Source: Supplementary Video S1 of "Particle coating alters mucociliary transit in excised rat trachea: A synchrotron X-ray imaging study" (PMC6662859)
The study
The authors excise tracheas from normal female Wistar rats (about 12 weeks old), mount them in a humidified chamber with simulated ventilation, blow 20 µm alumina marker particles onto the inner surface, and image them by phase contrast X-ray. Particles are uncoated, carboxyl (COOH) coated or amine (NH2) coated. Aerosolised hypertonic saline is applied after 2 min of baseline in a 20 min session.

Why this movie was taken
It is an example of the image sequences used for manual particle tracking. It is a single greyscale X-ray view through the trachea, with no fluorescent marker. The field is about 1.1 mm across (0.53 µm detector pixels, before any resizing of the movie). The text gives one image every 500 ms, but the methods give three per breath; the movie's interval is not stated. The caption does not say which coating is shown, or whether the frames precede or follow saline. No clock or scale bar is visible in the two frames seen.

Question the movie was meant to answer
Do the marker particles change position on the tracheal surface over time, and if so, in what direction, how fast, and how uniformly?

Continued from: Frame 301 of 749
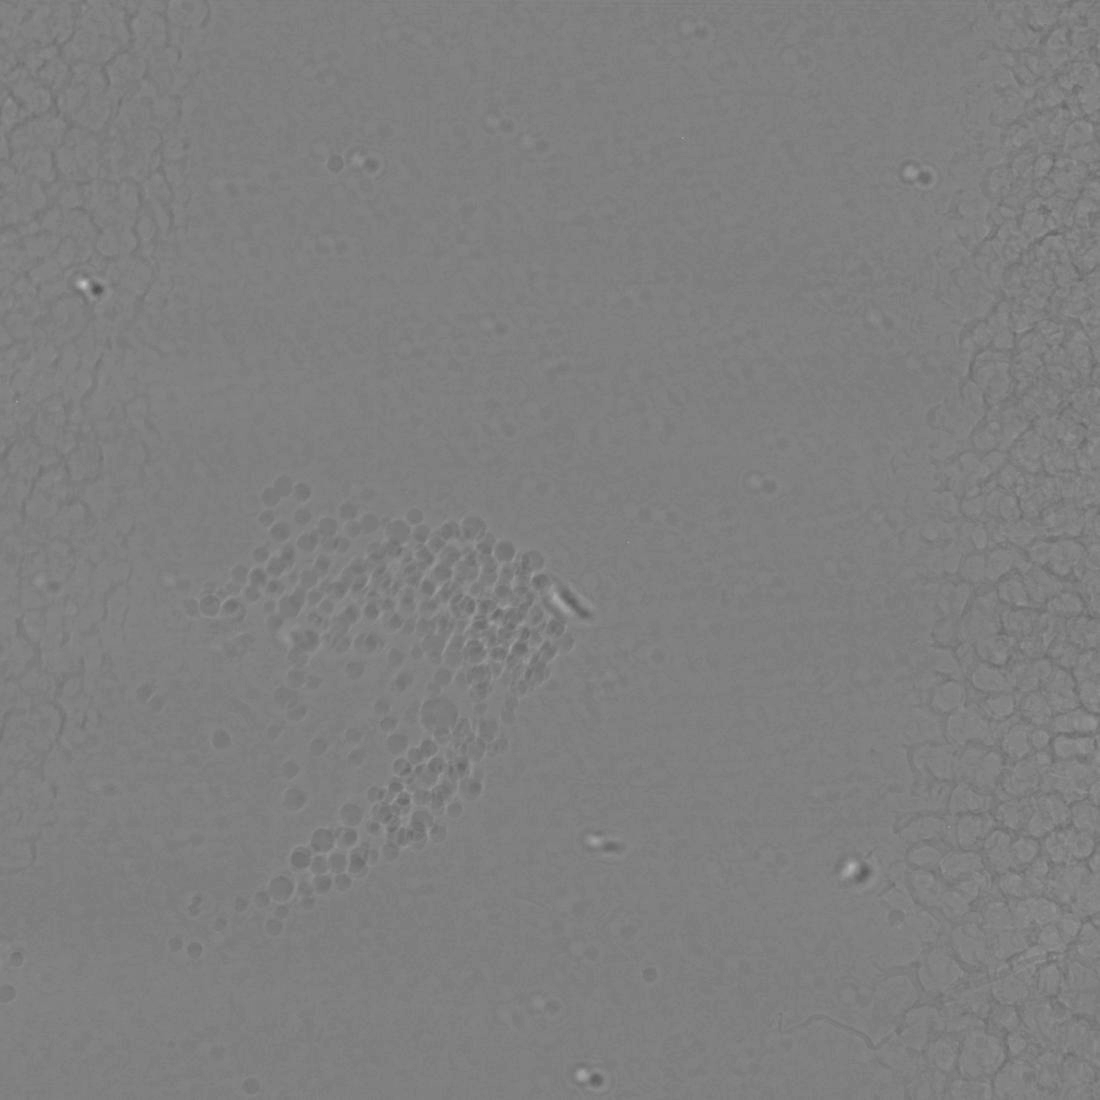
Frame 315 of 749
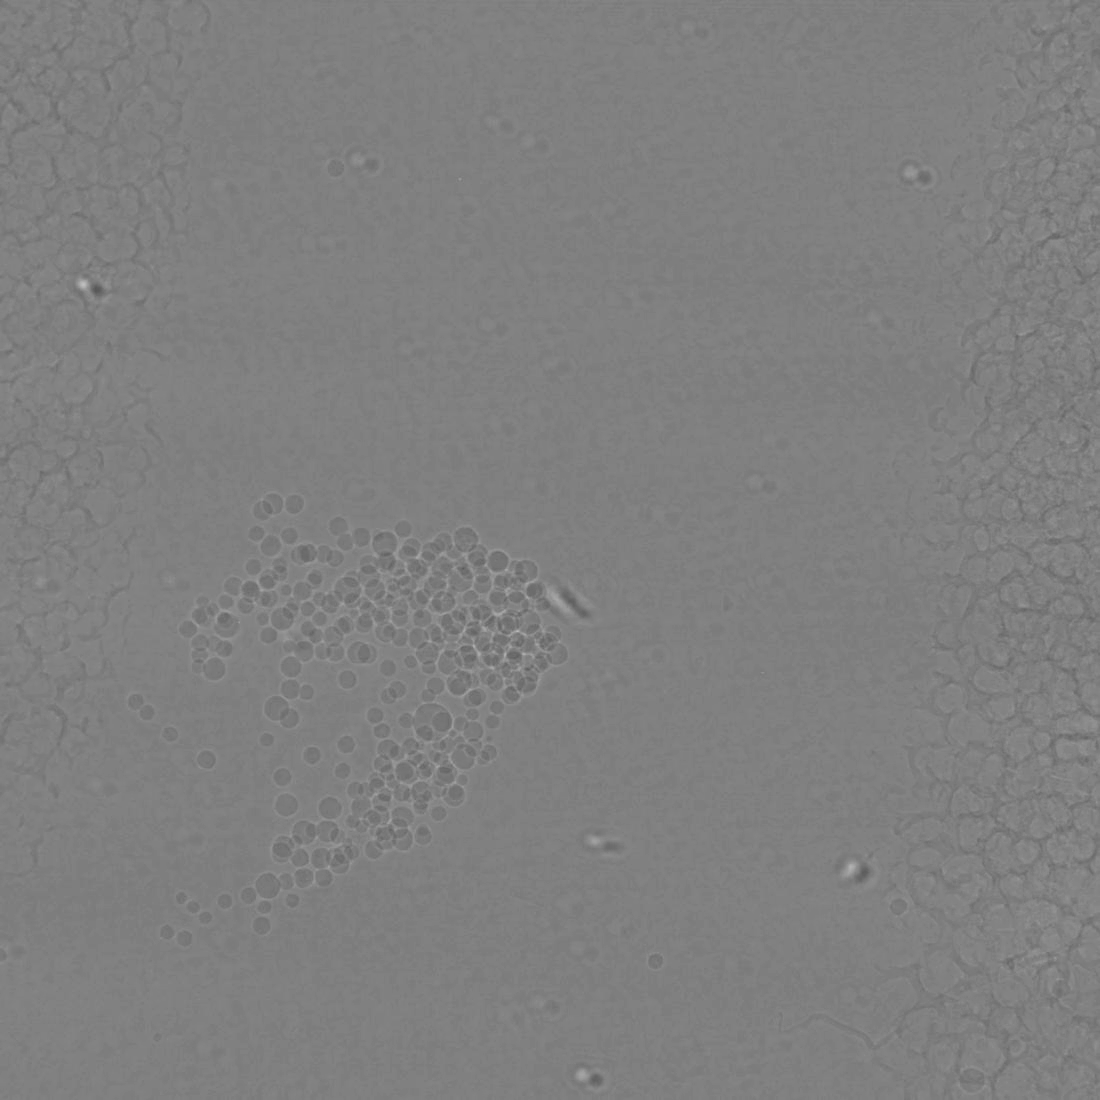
The airway wall has swung back from its large excursion, and the layer carrying the raft has largely spent its backward surge without resuming clearance. The flanking cells returned by about 2–5 µm to near their usual breathing position. The largest body slipped back only about 8–9 µm, against nearly 70 µm in the exposure before.

The load is converging sideways. Upper particles moved back and obliquely inward by about 12–18 µm, and small ones at the tail of the lower arm moved back and inward the other way by about 14 µm. The lower particles, and a distant single that returned about 14 of the 20 µm it had just moved, are largely undoing the previous crosswise swing, and the upper side shares the wall's return direction. So much of this convergence is probably recovery from the wall movement, with some liquid flow added, and not a new drive.

Rims are crisp again, in the raft and in isolated singles. Together with the returning wall, this favours movement during the earlier exposure over fresh liquid covering the particles. Saline delivery remains unproven.

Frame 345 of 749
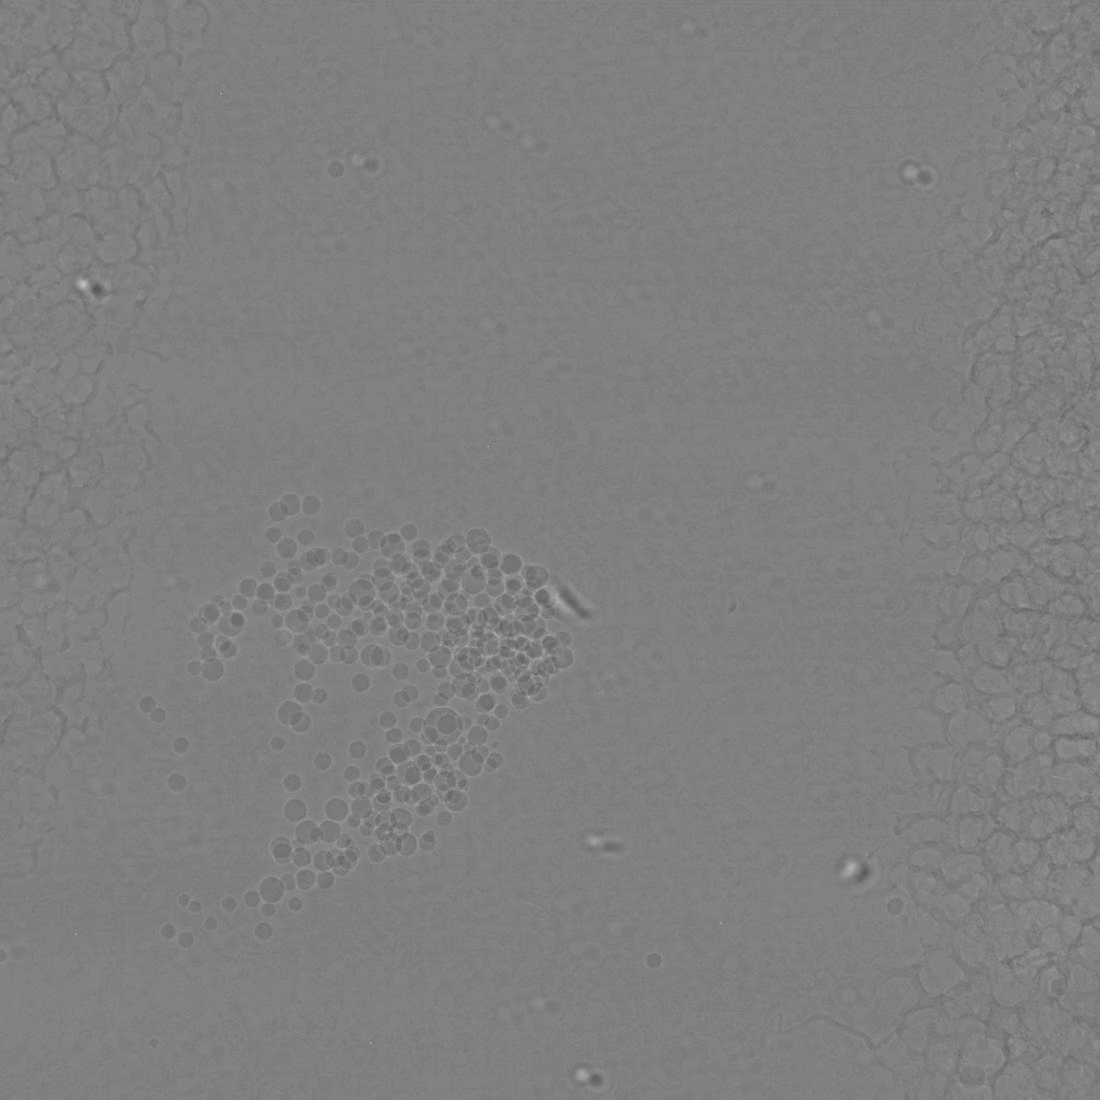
The layer carrying the raft has resumed forward transport after its reversal, but weakly. The largest body regained about 11 µm in two similar exposure steps of 5–7 µm, against nearly 80 µm lost. The first of these falls in the breathing phase at which the raft had lately been slipping back, so some steadier forward pull has been added. Gradual relaxation of displaced mucus or liquid would do this, as could surviving ciliary drive.

The old strain pattern has returned: the upper rear gained about 15–18 µm, the leading tip 5–10 µm and much of the lower arm's tail only 0–5 µm. The same arm dragging before and after the setback points to locally higher drag or weaker drive there.

Behind the raft, one particle travelled nearly 40 µm backward and obliquely, mostly early, while neighbours within about 45 µm moved forward 10–15 µm. Different depths, opposite walls or a local countercurrent could explain such opposition. Both flanks' cells kept to their small breathing swing, and ciliary drive remains unproven.

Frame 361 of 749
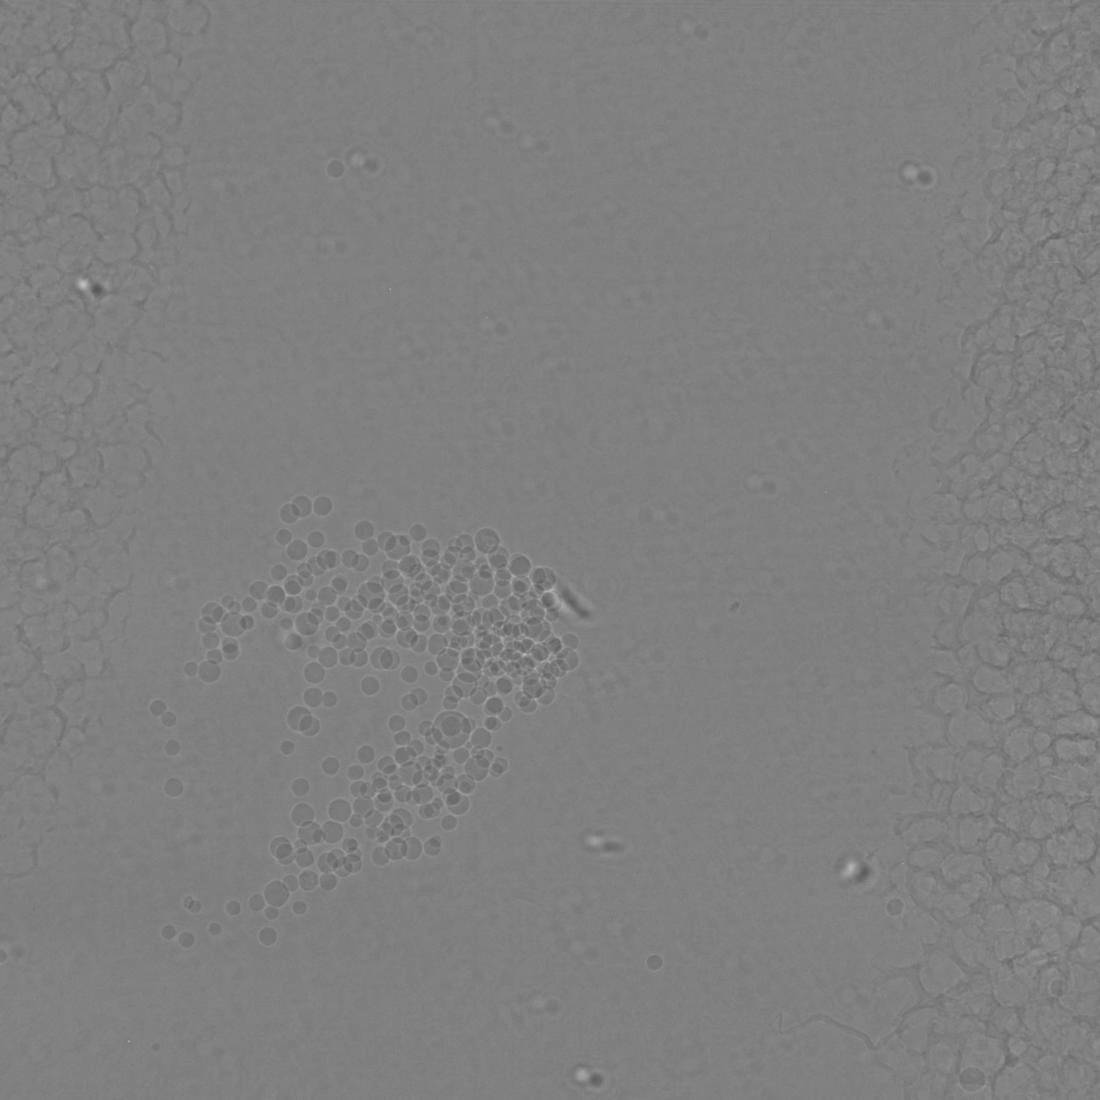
The layer carrying the raft keeps creeping forward, with no new surge. The largest body gained about 8–9 µm at the breath's pushing phase, only slightly more than the 5–7 µm steps before it. Since the reversal settled, one breath has returned roughly 19 µm along the raft's path, so recovery is slow beside the nearly 80 µm lost. The upper rear still gained 10–12 µm against 6–7 µm at the leading tip, and parts of the lower arm barely moved, so slow compaction continues.

At the upper rear, overlapping discs are now sliding apart. A small particle over a larger one advanced about 10 µm while the larger moved only 2–3 µm, and another large one nearby slipped back about 3 µm. Behind them, a pair moved forward about 10 µm while a single within roughly 40 µm went back about 9 µm. Particles that cross over each other probably sit at different depths or on opposite walls, which favours those readings over one shared surface flow. Distant singles held still, both flanks' cells kept to their breathing swing, and ciliary drive remains unproven.

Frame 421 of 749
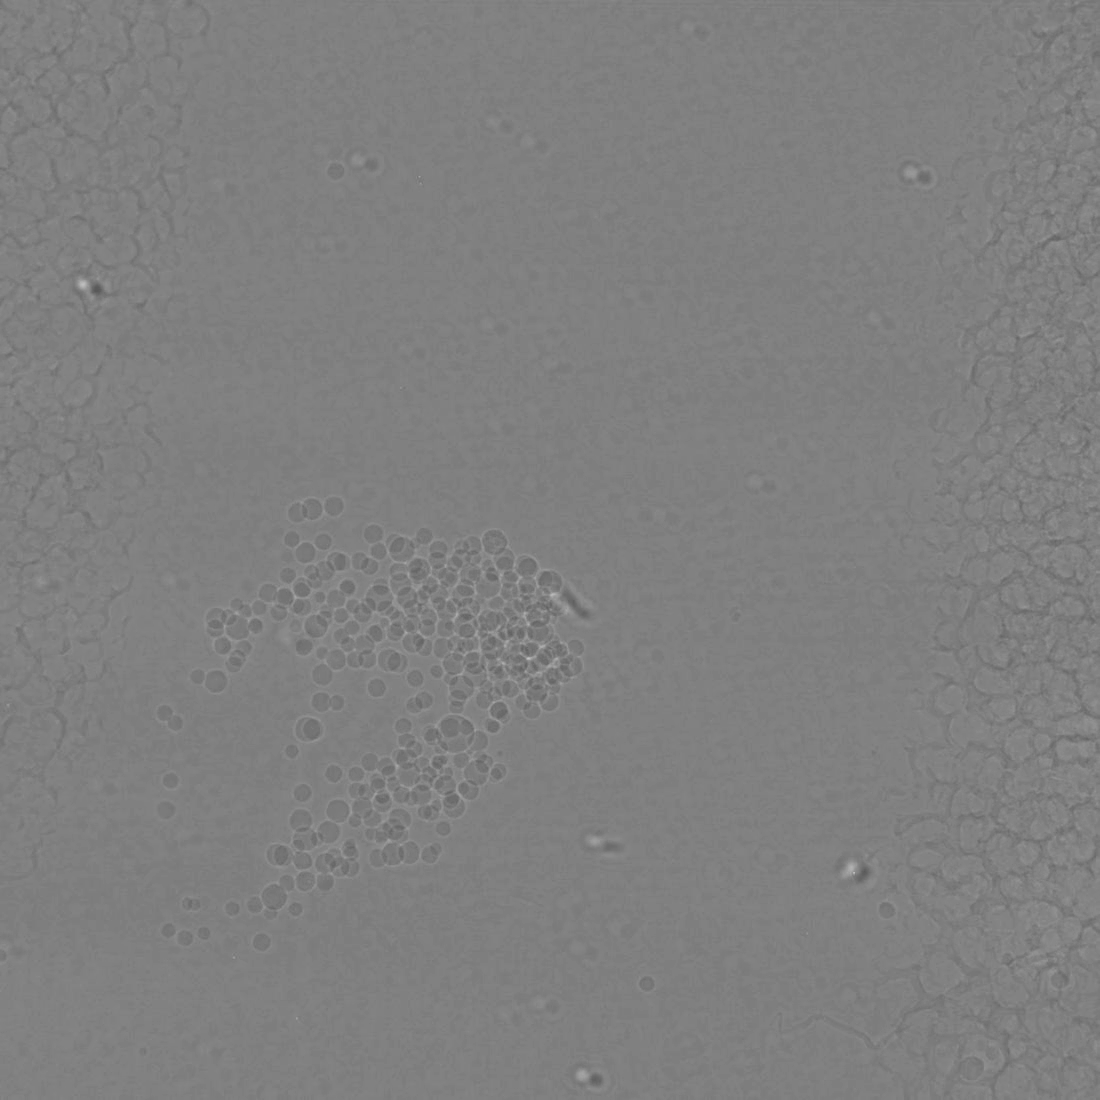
The layer carrying the raft now mostly rocks with each breath and gains little. The largest body moved about 3 µm back, 3 and 8 µm forward, then 4 µm back in four exposures, following the wall's three-exposure rhythm. Between matching phases it gained about 8 µm, against 19 µm over the breath before, so the recovery after the reversal is dying away as the earlier advance did. Upper particles gained about 7–12 µm, while much of the lower arm rocked with a slight sideways shift and no clear forward gain, so the load is turning and starting to open out. Higher drag there, a weak countercurrent or relaxing mucus could do this.

Behind the raft, two singles jumped about 20 µm together in the last exposure step, nearly at right angles to it, a local pulse the raft did not share. An isolated particle farther away moved about 20 µm in a similar direction, but earlier. In the raft's gap, a larger disc slid under or over a smaller one, again suggesting different depths or walls. Flank cells moved only with the breath, and ciliary drive remains unproven.

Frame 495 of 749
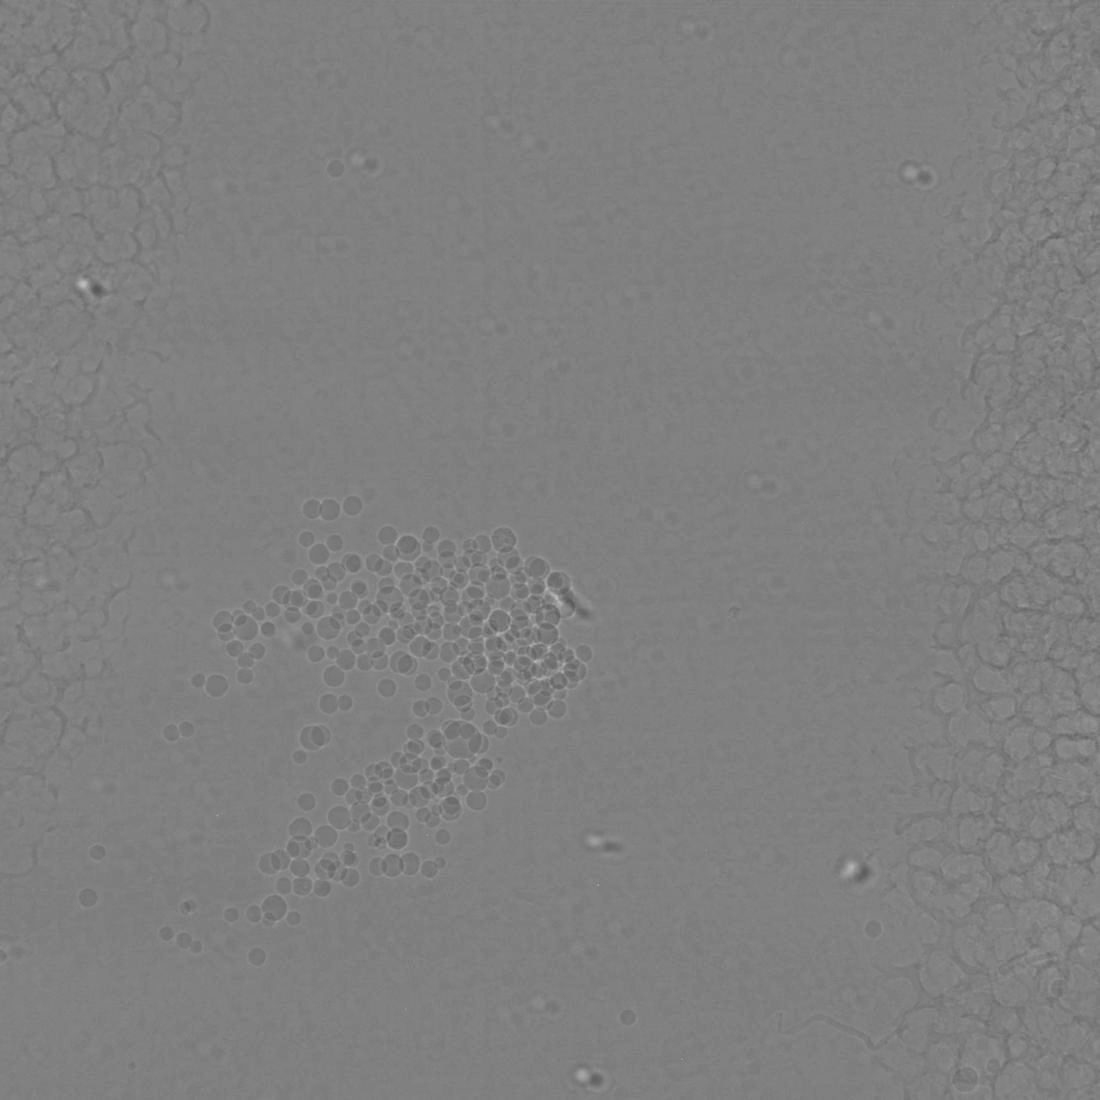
The airway surface now carries at least two transport directions, and the stronger one lies outside the raft. The two singles behind the raft that jumped last time travelled another 100–115 µm backward and obliquely, fastest in the first half of the interval. What I called a local pulse is therefore longer-lived drift. Their larger steps fell at no consistent breathing phase, unlike the raft's. Two isolated particles far beyond the raft went the same general way, by about 40 and 25 µm, while one at the opposite side held still.

The raft barely gained ground. Its largest body rocked by about 5 µm with each breath but, compared at matching phases, gained only 1–2 µm per breath, with a small sideways shift. Upper rear particles still crept forward about 10 µm, but much of the lower arm slid 7–11 µm sideways, partly along the outsiders' drift, so the load keeps opening out.

A neighbouring stream probably drags on that arm. Obliquely beating cilia could drive it, but draining liquid or airflow could too; particles on opposite walls would also show divergent directions. Flank cells moved only with the breath.

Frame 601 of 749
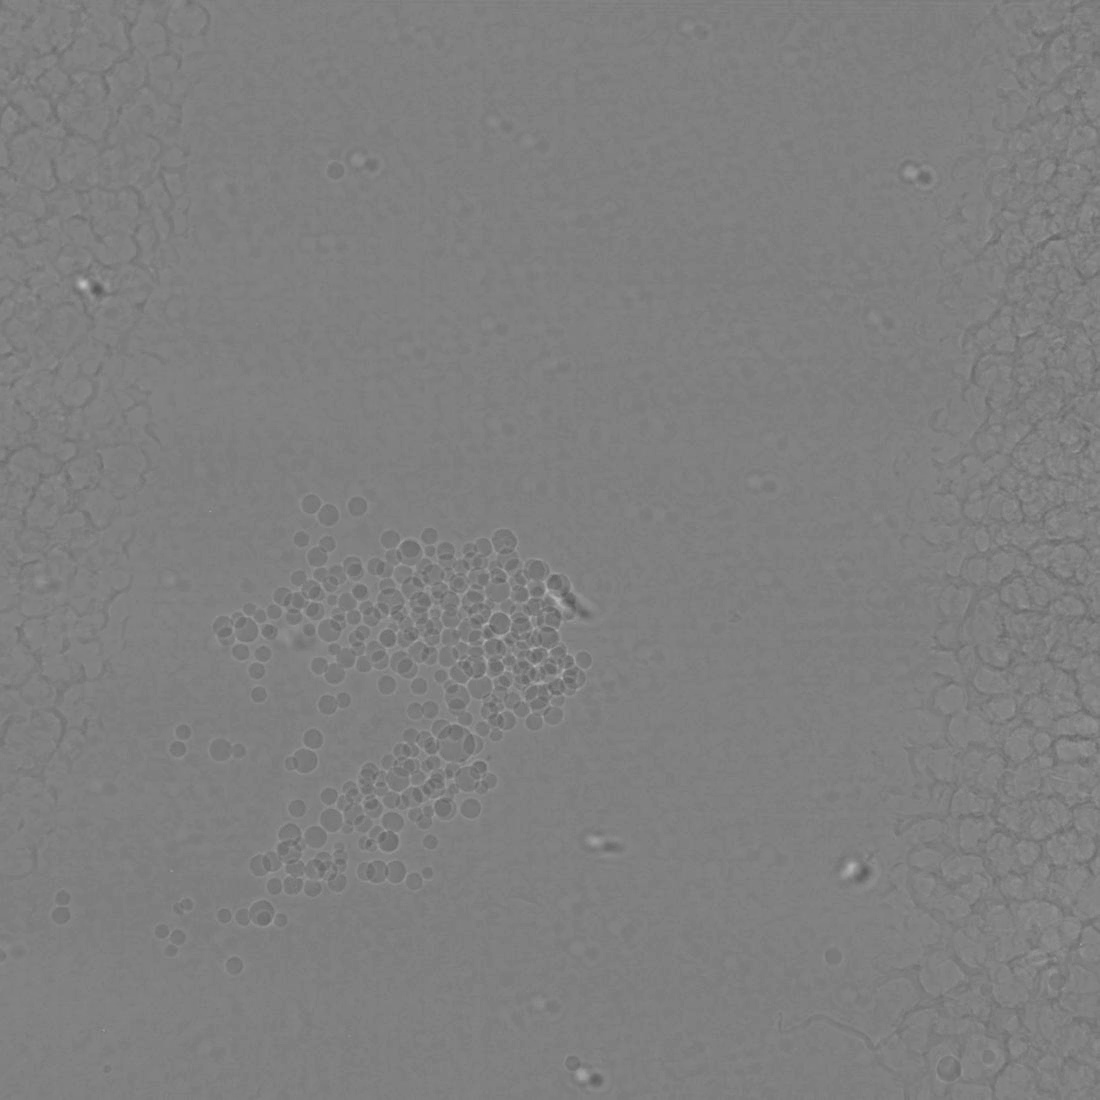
The airway surface has stopped clearing the raft forward, while oblique drift continues around it. Even the upper rear, which had always crept ahead, barely moved between matching breathing phases. The largest body still rocked about 5 µm with each breath, but over two full breaths it shifted only about 2 µm back and 4 µm sideways. Much of the lower arm retreated and slid sideways about 6–9 µm, so the load is still opening out. Two isolated particles far beyond it drifted about 70 and 50 µm the same backward-oblique way, while one at the opposite side held still and the flanks' cells moved only with the breath.

Behind the raft, a late pulse struck locally. A large particle and its small neighbour crept together, then shifted about 10 and 36 µm nearly at right angles to the raft in the last two exposures, the small one crossing over the large. About 200 µm away, one earlier drifter jumped about 25 µm and drew up beside its partner, perhaps helped by capillary attraction. Steady drainage alone would not give such a burst; intermittent ciliary drive or mucus releasing from adhesion fits better, though airflow remains possible.

